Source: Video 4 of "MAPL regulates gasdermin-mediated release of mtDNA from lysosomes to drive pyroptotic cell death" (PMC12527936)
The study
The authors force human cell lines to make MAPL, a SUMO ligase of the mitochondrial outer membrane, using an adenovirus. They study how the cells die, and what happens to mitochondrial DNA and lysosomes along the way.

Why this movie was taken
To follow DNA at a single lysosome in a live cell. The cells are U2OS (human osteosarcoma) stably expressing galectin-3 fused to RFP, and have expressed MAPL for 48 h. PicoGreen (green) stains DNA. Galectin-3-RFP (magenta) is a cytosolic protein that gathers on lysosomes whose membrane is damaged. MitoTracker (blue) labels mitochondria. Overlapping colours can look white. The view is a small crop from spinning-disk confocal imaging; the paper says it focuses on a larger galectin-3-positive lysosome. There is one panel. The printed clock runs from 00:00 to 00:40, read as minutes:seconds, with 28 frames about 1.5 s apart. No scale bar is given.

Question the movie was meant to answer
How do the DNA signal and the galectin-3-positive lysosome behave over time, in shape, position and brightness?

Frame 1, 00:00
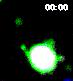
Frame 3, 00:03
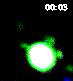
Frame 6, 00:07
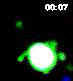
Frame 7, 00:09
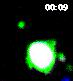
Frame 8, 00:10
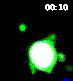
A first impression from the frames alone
Projections leave the lysosome as DNA-rich, galectin-3-poor structures. Seen: PicoGreen fills the broad bulge, both arms and their beads, while galectin-3 is not resolved along them; only the side knob repeatedly has a pale tip. Known: galectin-3 binds lumenal sugars exposed by damage. Inference: tubules drawn from the same damaged membrane might be expected to carry some galectin-3, so its apparent absence could mean extruded DNA without a damaged membrane coat, or tubules whose membrane stays sealed and excludes galectin-3. Either would imply that DNA exit sites and galectin-3 sites are spatially separate on one organelle. A weak galectin-3 signal below the display threshold remains the simplest alternative.

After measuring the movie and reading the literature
Missing galectin on DNA arms may be clipping
On the one damaged lysosome filmed, DNA-bearing arms show no visible galectin-3, but where two of the three structures attach the lysosome's own edge looks about as galectin-poor, and the display appears to hide weak galectin, so exclusion from the arms is not shown.

The tests that would settle this could not be run: there are no unclipped channels, no membrane marker and no second galectin-3 movie. Everything below concerns one lysosome.

A broken lysosome exposes sugars on its inner face, and cytosolic galectin-3 sticks to them (established). DNA-bearing arms without galectin-3 might be sealed tubules or naked DNA. The first reader saw green arms with no magenta. I asked whether that is a property of the arms or of the picture.

The absence is there as displayed. At matched PicoGreen brightness, arms and bulge carry red 15.6, the side knob 52.7 and unattached DNA puncta 16.4. Compression does not hide it: galectin injected at a fifth of the green would have been recovered. The knob shows that this display can reveal galectin on a small bud.

The key comparison is with the lysosome's own edge, the test the first reader named. Both channels are saturated, and a green rim extends beyond the galectin core. For 2 of 3 structures the adjoining rim is about as red-poor: upper left 9.5 against 4.0-24.1 for arm 1 (6 of 8 frames at or above the rim); top 16.6 against a mean of 17.6 for arm 2. But 16 of 27 arm-2 segments lie below that rim mean, and the third structure, the bulge, lies below its rim (34.2) in 7 of 8 frames. Right and bottom rims are redder still (38-48). So a constant galectin-to-DNA ratio could produce the arms, but the ratio is uneven over the organelle and a local deficit is not excluded.

The source paper's figures favour a display effect. Fig 6d shows galectin-3's cytosolic haze; in Fig 6g, the stills of this movie, it is black, and movie background red is 1.0. Weak galectin has probably been cut off (inference). Fig 6g already prints the galectin row with arrowheads at the arms and no signal. The text calls these tubulation events and puffs of DNA.

Two caveats: blue exceeds red in the neck of arm 2 from frame 18, with a MitoTracker trace above the body at 37.5 s, so mitochondrial material may be involved; and Video 2 splits a fast lysosome's colours in one frame.

Even a real deficit has a precedent: damaged U2OS lysosomes make tubules lacking lysosomal membrane markers, which should bind little galectin (inference). DNA as their cargo would be new, but is untested. I put display clipping at about 60%.

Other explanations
1. Real galectin-poor membrane tubules (about 20%). For: published LYTL tubules from damaged lysosomes lack lysosomal membrane markers; bulge, knob and bottom-rim comparisons. Against: arms 1 and 2 about match the local rim; no membrane marker here.
2. DNA vesicles or mitochondrial fragments docked on or beside the lysosome (about 13%). For: arms have the same red as unattached puncta (15.6 vs 16.4); blue exceeds red in the neck of arm 2 from frame 18 (4.5-10.8, against -1.7 to 2.4 in frames 9-17); Fig 6g MitoTracker row shows a trace above the body at 37.5 s; the paper reports DNA vesicles arriving at lysosomes. Against: arm 1 appears to extend and swing while attached.
3. Naked DNA extruded without membrane (about 4%). For: authors describe diffuse puffs. Against: nothing shows membrane is absent; the arm-2 bead persists about 30 s.
4. Lag between colour channels as sole cause (about 3%). For: seen in Video 2 frame 22. Against: lag displaces red rather than removing it, and arm 2 moves little.

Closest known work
Nearest: PMC12459091 (opened at passages). In U2OS cells damaged lysosomes form LRRK2/JIP4 tubules 'negative for lysosomal membrane markers' that resolve into vesicles; RILPL1 tubules lack LRRK2 and LAMP1; about 66% of LRRK2+ lysosomes are galectin-3+; cargo unidentified. Same: tubules differing from a damaged parent lysosome. Differs: LLOMe trigger, no DNA, and the passages read do not report galectin along tubules. Left as new, if real: DNA as cargo of galectin-poor tubules, untested here.
PMC12527936 (source, opened): same movie; shows galectin-free arms without comment.
PMC8666849 (opened at passages): delivered mRNA escaping from endosomal recycling tubules. Differs: early/recycling endosomes, synthetic cargo, no galectin along tubules in the passages read.
PMC12217163 (opened at passages): galectin-marked endosomes release little RNA; cargo and lipid segregate; damage is local. Differs: lipid nanoparticles, no tubules in the passages read.
PMC8149644 (not opened, abstract opening): mtDNA escaping lysosomal degradation.

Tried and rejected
Taking low arm red as absence: not accepted once the body edge was measured at matched green. Compression hiding galectin: rejected, red of 0.2 x green or more is recovered. Compression faking all the red residue: accounts for perhaps 6-9 of 15.6. Pooling all rims goes against my reading at high green; the redder right and bottom sectors contribute most. Repetition: no other movie has galectin-3. Peer review: scanned pages, 3 of 38 viewed.

